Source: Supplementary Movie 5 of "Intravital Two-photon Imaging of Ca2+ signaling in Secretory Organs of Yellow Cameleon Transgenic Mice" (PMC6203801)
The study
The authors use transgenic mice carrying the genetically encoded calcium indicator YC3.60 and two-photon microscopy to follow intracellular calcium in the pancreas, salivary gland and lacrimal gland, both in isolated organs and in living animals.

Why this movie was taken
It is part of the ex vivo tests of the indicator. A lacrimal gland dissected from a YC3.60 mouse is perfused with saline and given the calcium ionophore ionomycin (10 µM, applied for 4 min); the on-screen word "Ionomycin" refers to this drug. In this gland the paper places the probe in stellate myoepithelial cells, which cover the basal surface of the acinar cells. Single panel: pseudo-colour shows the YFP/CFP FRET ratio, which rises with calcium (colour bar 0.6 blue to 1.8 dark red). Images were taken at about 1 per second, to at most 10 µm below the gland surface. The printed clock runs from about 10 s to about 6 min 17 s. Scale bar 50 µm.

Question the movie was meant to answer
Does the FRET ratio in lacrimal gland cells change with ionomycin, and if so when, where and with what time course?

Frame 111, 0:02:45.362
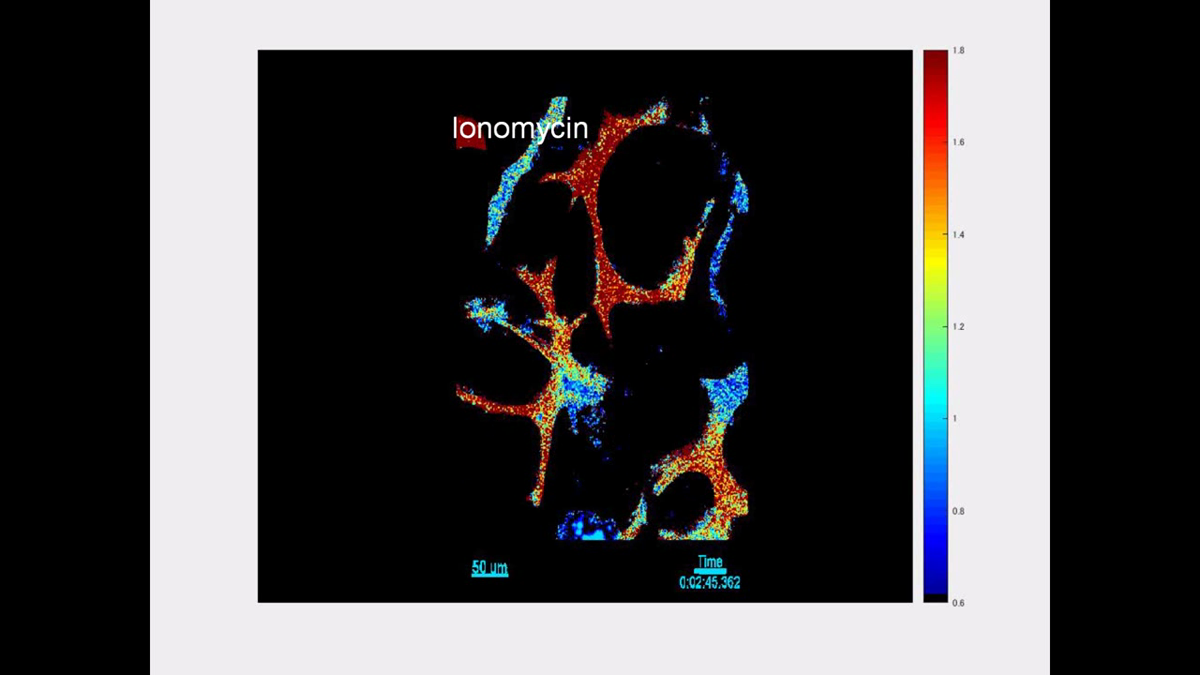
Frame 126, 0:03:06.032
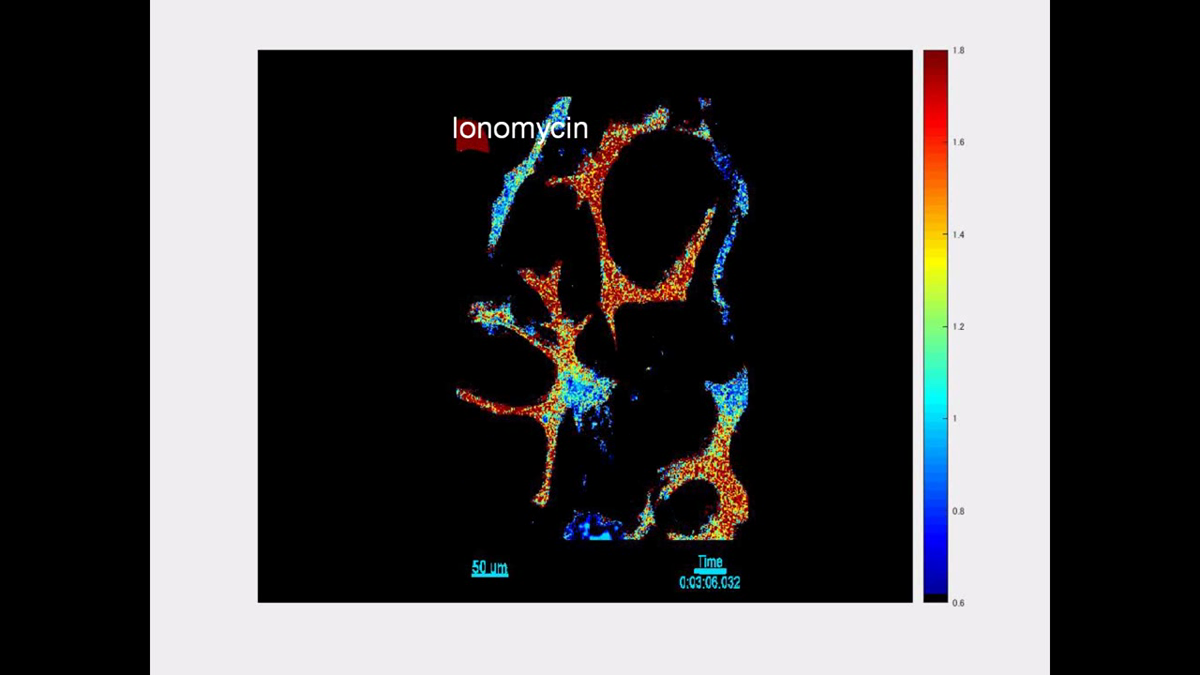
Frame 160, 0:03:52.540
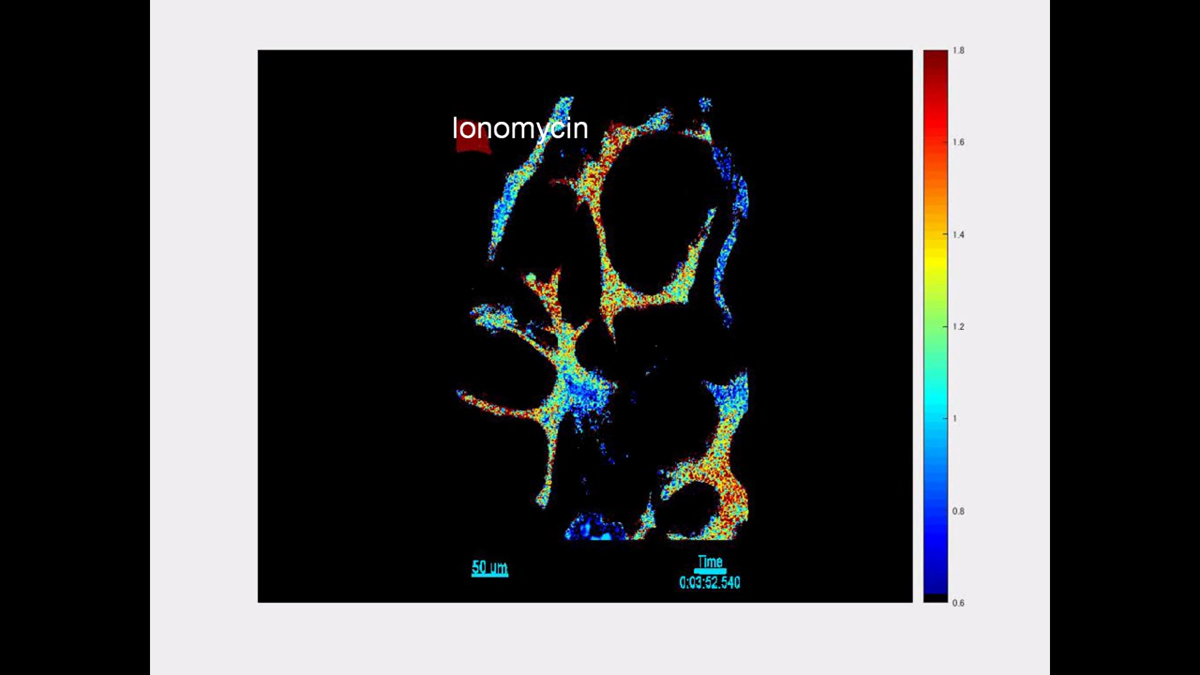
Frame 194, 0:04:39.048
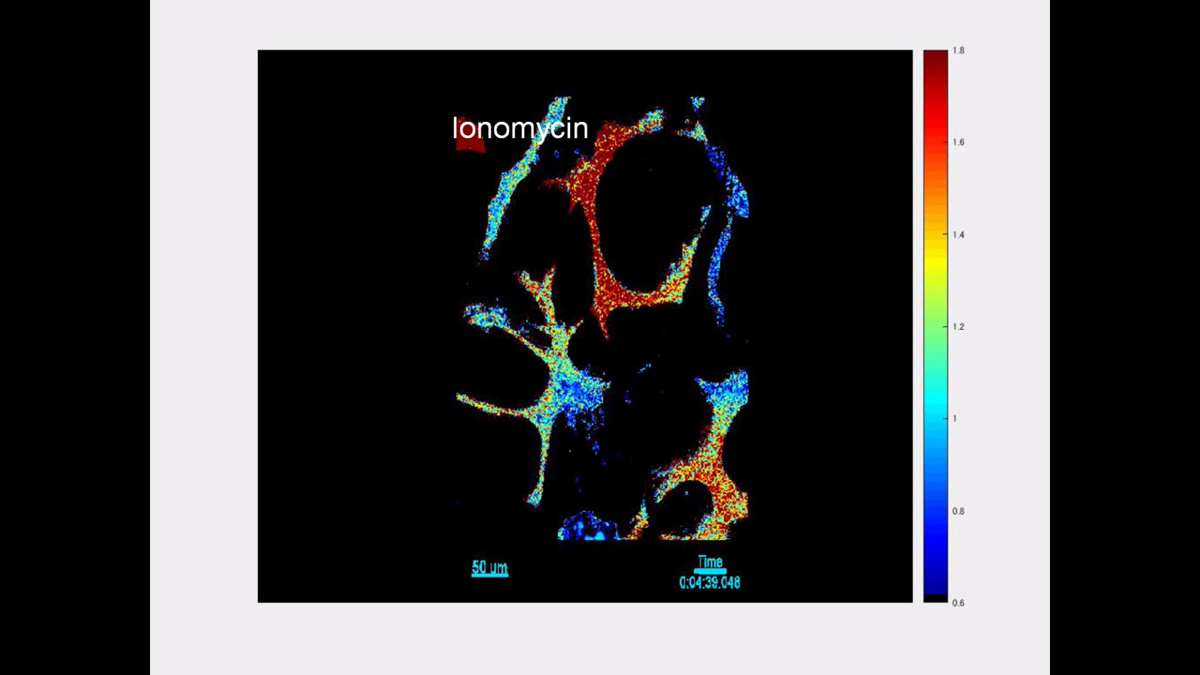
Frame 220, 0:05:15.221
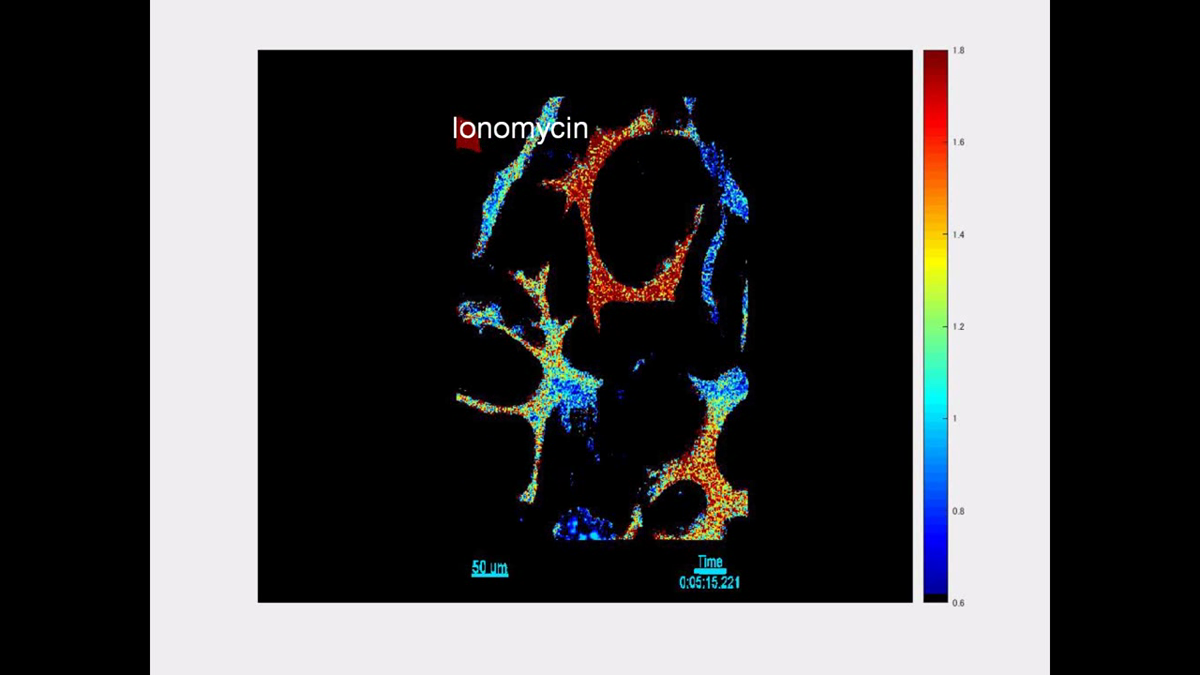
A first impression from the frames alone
A calcium-following contraction in two steps around one putative acinus. Frames: the loop stays within about 1% at baseline, is about 17% smaller by 3:00, recovers only to about 14% smaller as calcium falls, then tightens to about 26% smaller by the end. Known: myoepithelial cells hold smooth-muscle-type actin and contract to receptor agonists. The movie was made to test an indicator, so measurable mechanical output in the same record is a bonus. Inference: most likely myosin-driven shortening; shrinkage of the enclosed acinus by secretion, or tilt out of the plane, could add.

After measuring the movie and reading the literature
One tear-gland cell tightens twice after calcium rises
After a calcium-raising drug, one of three measurable myoepithelial cells in an isolated mouse tear gland shortened about 16 seconds behind its calcium rise, partly relaxed, then tightened further, shrinking the space it encircles by about 30% in the image plane, while two neighbours whose calcium also rose did not shorten overall.

What cannot be tested comes first. There is no z-stack, no myosin block, no vehicle control and no second lacrimal ionomycin movie. Of three cells in this field whose calcium rises, one shortens overall. The claim is therefore about one cell.

Lacrimal myoepithelial cells wrap acini like muscular baskets. Five landmarks on the upper cell enclose an area that is steady to 0.6% at baseline, falls to 0.80 by 3:06-3:16, recovers to 0.86 by 4:29 and falls to 0.70 at the end. Leaving out any landmark keeps both steps, with end values from -25 to -41%. Inner-wall height shows the same sequence. An ellipse fit gave only -10% at the end and a value above baseline between steps, because it crossed the open side of the loop. The observation is confirmed; the percentages carry that uncertainty.

The change is local. All segments of the cell shorten, by 10-23% in step 1 and 11-35% at the end. Long distances across the star cell, and from it to the lower-right cell, stay within 2%, and the gap between the contracting cell and the star opens 23%. A pre-drug drift of about 12 px left the loop unchanged. Some narrowing of the field as a whole, a few percent, and late entry of new processes mean focus or tissue movement adds error.

Calcium leads. Whole-cell half-rise is at 147.5 s and half-shrinkage at 163.7 s; the second rise (240-281 s) precedes the second tightening (293 s).

Evidence against a simple rule is substantial. The star cell's fork reached a ratio of 1.70 with no overall shortening, though one internal span shortened 13%; the lower-right span lengthened 13%. The final tightening proceeds while the ratio is flat or slightly falling. Held shortening between steps is close to what the incomplete calcium fall would give, so I do not claim a latch.

In the salivary gland one strut shortened 14% and recovered; the pancreas, which lacks these cells, showed no general shortening at lower magnification. These are single movies.

The paper reports the rise, dip and plateau of calcium; its Fig. 4E shows this field without measuring shape. Oxytocin is already known to shrink lacrimal acini by 20% and cultured cells by 11.5%. What remains new is calcium and shape together over time in one cell.

My inference is active, probably myosin-driven, shortening; passive following of a secreting acinus and drug toxicity are not excluded.

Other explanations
1. Tilt, focus or tissue movement as main cause (about 12%). For: field drift reverses at step 1, new processes enter at the right, the field as a whole narrows by a few percent, local spans lengthen elsewhere. Against: long distances in the star region stay within 2%; loop stable through earlier drift; both steps survive removal of any landmark, including the two most focus-prone.
2. Acinus loses volume by secretion and the cell follows passively (about 10% as main cause; could contribute). For: acinar cells are invisible here. Against: the wall shortens along its length rather than slackening, and pulls away from its neighbour.
3. Mask or colour artefact (under 3%). Against: landmark-to-landmark distances change, later than the colour.
4. Ionophore toxicity or calcium-overload shrinkage (about 10% as contributor, especially late). For: a non-physiological drug, no return to baseline. Against: partial re-extension between steps.

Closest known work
Nearest: PMC6028591 (opened, passages): oxytocin reduces mouse lacrimal acinus area 20%, perimeter 11%, Feret diameter 13%. Same gland, cell type and effect size; differs in phalloidin-stained acini, group comparison, no calcium trace.
PMC8626846 (opened, passages): cultured lacrimal myoepithelial cells raise calcium and shrink 11.5% in 20 min with oxytocin, blocked by 2-APB. Differs: isolated cells, separate assays, slower.
PMC10657463 (opened, passages): live sweat-gland myoepithelial contraction to pilocarpine; cites Sato 1979 that ionophore A23187 did not contract the duct, a contrast with this movie.
PMC9491489 (listing only): lacrimal myoepithelial contraction and cytokines.
Left as new: only the time course of calcium and shape in one cell in intact tissue, with ionomycin.

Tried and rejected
Ellipse fit (jumped to a neighbour's process; gave -10% at the end). Width at fixed rows (mixed: some rows widened, others narrowed, as the loop changed shape). Late right-arm calcium as local driver of step 2: timing fits (281 against 293 s), but most late shortening is in the left wall and top. Latch-like memory: downgraded, since recovery of length (30%) is close to the fall in ratio (about 40%) and the ratio is clipped. Lagged correlation peaks broadly at 15-20 s (0.78), not causal proof. General rule that calcium shortens every cell: rejected, 1 of 3. Pancreas grid test: its minimum value (-100%) is tracking failure, so only median and 5th percentile are used.

